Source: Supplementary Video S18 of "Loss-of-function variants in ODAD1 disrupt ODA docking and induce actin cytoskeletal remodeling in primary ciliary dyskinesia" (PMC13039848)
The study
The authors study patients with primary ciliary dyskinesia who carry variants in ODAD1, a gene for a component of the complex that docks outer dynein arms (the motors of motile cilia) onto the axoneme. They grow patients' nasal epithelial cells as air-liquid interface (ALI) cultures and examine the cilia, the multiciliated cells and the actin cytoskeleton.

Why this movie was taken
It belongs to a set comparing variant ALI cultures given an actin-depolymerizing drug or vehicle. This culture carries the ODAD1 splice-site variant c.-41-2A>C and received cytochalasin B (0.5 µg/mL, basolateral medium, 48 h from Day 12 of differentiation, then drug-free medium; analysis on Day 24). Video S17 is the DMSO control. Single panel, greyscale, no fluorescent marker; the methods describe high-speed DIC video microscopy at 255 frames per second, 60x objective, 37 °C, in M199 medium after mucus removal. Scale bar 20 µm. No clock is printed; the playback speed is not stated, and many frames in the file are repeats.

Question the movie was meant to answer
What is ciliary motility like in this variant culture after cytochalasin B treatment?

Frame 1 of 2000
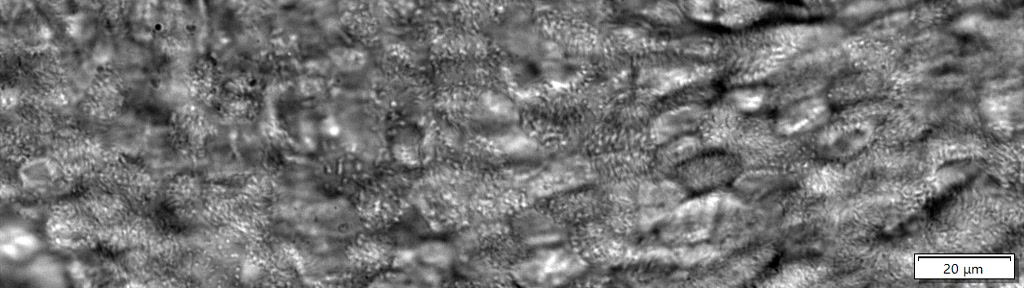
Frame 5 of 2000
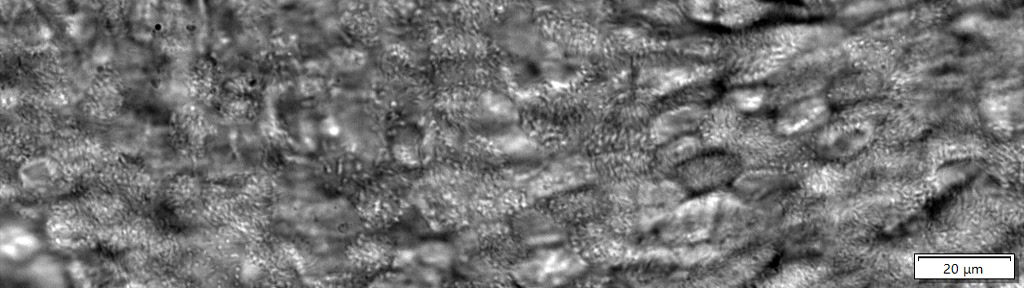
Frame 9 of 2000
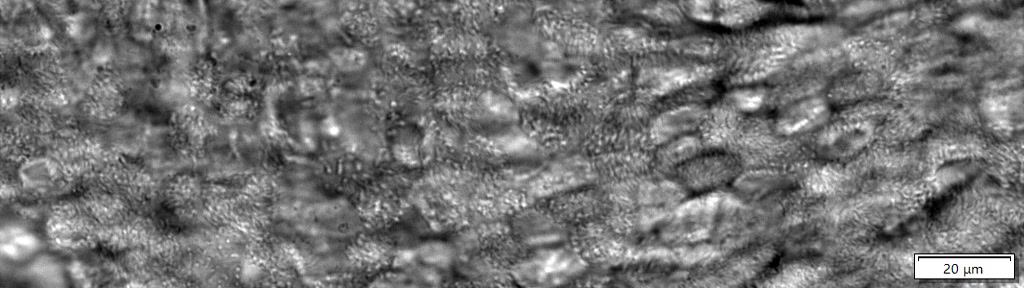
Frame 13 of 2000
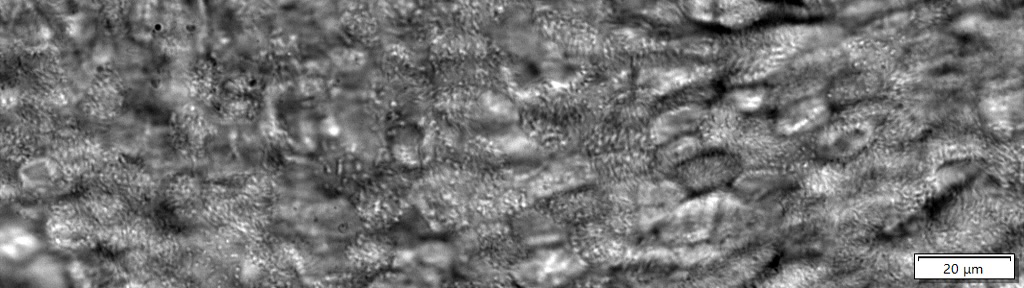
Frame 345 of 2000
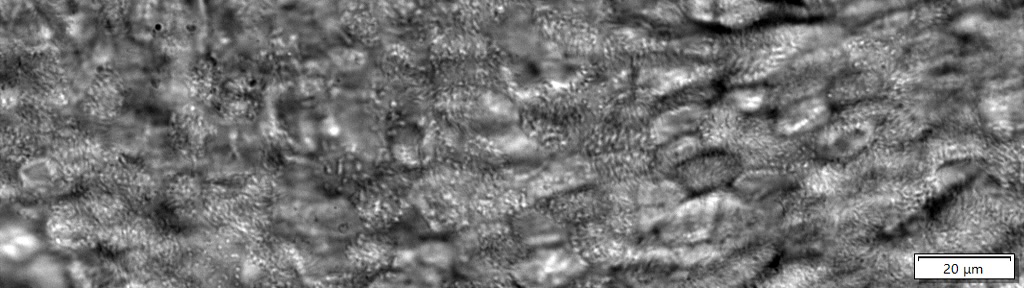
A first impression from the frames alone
Sudden darkening of micrometre-sized spots recurs on a few smooth cells. The notes count at least 14 spots about 0.8 to 1.6 µm wide that darken abruptly and often recover only partly, with repeats on or beside the same smooth cells. A shared direction of change and incomplete recovery fit one-way loss of dense contents better than vesicles drifting randomly through focus. The obvious reading is mucin granules fusing one at a time. More than a dozen in a few seconds, concentrated on few cells, seems frequent for resting secretion. A possible reason is that the wash used to remove mucus released ATP: in airway epithelia, mechanical stress releases ATP, which drives mucin secretion through P2Y2 receptors. Similar events in the vehicle culture fit a handling effect better than a drug effect. Each event would also add mucus to a surface with almost no ciliary drive.

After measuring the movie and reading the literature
Tiny spots darken suddenly on airway cells
In one patient-derived airway culture filmed just after its mucus was removed, 25 micrometre-sized spots darkened suddenly within roughly eight seconds and mostly recovered only in part, which fits secretory granules emptying one at a time, though no marker shows what the spots are.

What the spots contain and why they darken cannot be tested here: there is no mucin label, no time series after washing, no ATP blocker, and the healthy culture is unreadable. What can be tested is whether the darkening is real, one-way and local.

It is. In S18, 25 isolated spots darkened and none brightened after filtering for single-signed lasting steps; before the shape filter it was 35 to 4. The detector finds artificial steps of either sign almost equally (35/35 dark, 33/35 bright), so the direction comes from the culture. Spots are 0.74-1.90 um wide; 18 of 25 fall within one or two kept frames, and the median spot regains 40% by 200 frames, although one of 13 recovers almost fully. They are closer together than random positions in the field (5.6 against 11.4 um). By eye, 5 of the 25 lie on the large oval cell. The preference for smooth surface is weak, especially in the folded region.

Other cultures show fewer and less clean events. The vehicle culture has 8 dark steps, about 6 of them falls, two of which recover completely. S15 has 4, one doubtful; S16 has 2, one convincing, plus a large bright step; S14 has none, with sensitivity unmeasured. The two variants disagree on a drug effect. The healthy control hid all 70 injected steps.

Release of single secretory granules is the best reading (about 70%), as an inference. Bleb collapse or vacuole opening would look similar, and a DIC image of a lost granule might be expected to show a light-dark pair rather than a single dark spot. From the control beat frequency the movie lasts about 8-9 s, so the oval cell fires about 33-38 times a minute. PMC4449158 quotes 0.05 per minute at rest and up to 118 in human cells under ATP. The reader's remark that this is frequent for rest holds for this one active cell.

Washing is a plausible trigger (about 45%): filming followed mucus removal immediately, and washing raises mucin secretion. Against it, cultures presumably handled alike differ widely. The ATP-P2Y2 step is untested and weaker, since the shear response persisted in mice lacking P2Y2.

The source paper's checked passages, Figs 2 and 6 and the supplement do not report these events. Granule release seen by DIC and wash-stimulated secretion are both known; what remains new is a candidate burst in one just-washed variant field.

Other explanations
About what the spots are: (1) other sudden surface events (bleb collapse, vacuole opening, endocytic cups, rupture of mucus threads), about 20%; size, speed and clustering do not exclude them. (2) Vesicles or cilia moving through focus, about 6%; against: 25:0 direction with a near-unbiased detector, drift 0.4 px, lasting falls; for: bipolar and toggling ciliary jumps do exist and were filtered out, and S17 has a reversible dip. (3) Compression or a jolt, about 4%; against in S18: falls at many different frames with gradual partial recovery; for: S16 has same-frame steps at several sites. The shuffle test does not exclude this rival. About what drives them: (4) cytochalasin B, about 15%; S18 25 against S17 8 (raw sensitivity 35/35 against 23/35), but the other variant goes the opposite way (S16 2, S15 4), and drug was withdrawn 10 days before. One field per condition, so no drug effect is shown or excluded. (5) High resting secretion of this culture, about 25%; not separable from washing here.

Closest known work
PMC4449158 (opened), nearest. Same: human airway goblet cells, single exocytic events counted by DIC (citing older explant studies that I did not open), washing and shear raise mucin secretion. Differs: post-wash secretion was measured biochemically; the single-event rates quoted are for rest and ATP. LEFT AS NEW: candidate single-event bursts, without added agonist, in one just-washed ODAD1-variant ALI field. PMC3776272 (opened): review of low basal and high stimulated exocytosis, with shear-released ATP, P2Y2 and A3; no comparable movie in the passages read. PMC6167051 (search result only): Ca2+ oscillations and baseline colon mucin release. PMC7312665 (search result only): HSVM of nasal cilia.

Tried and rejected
First detector, fixed noise floor: 12 dark, 3 bright, two bright flanking one dark event. Sensitive detector: 63 dark, 32 bright, inflated by switching ciliary sites; isolation and one-sign filters added, which are choices of mine and also remove some real-looking events near others. The a check shuffle failed for memory and was repeated in a check. A check stopped before S15, S14 and S10; a check covered S10 and S15, not S14. Rejected: a cytochalasin effect as shown (S16/S15 opposite to S18/S17); absence in the healthy control as evidence (0/70 injections found); exclusive location on smooth cells; all falls being irreversible (k88, k145 and two S17 sites recover largely or fully).

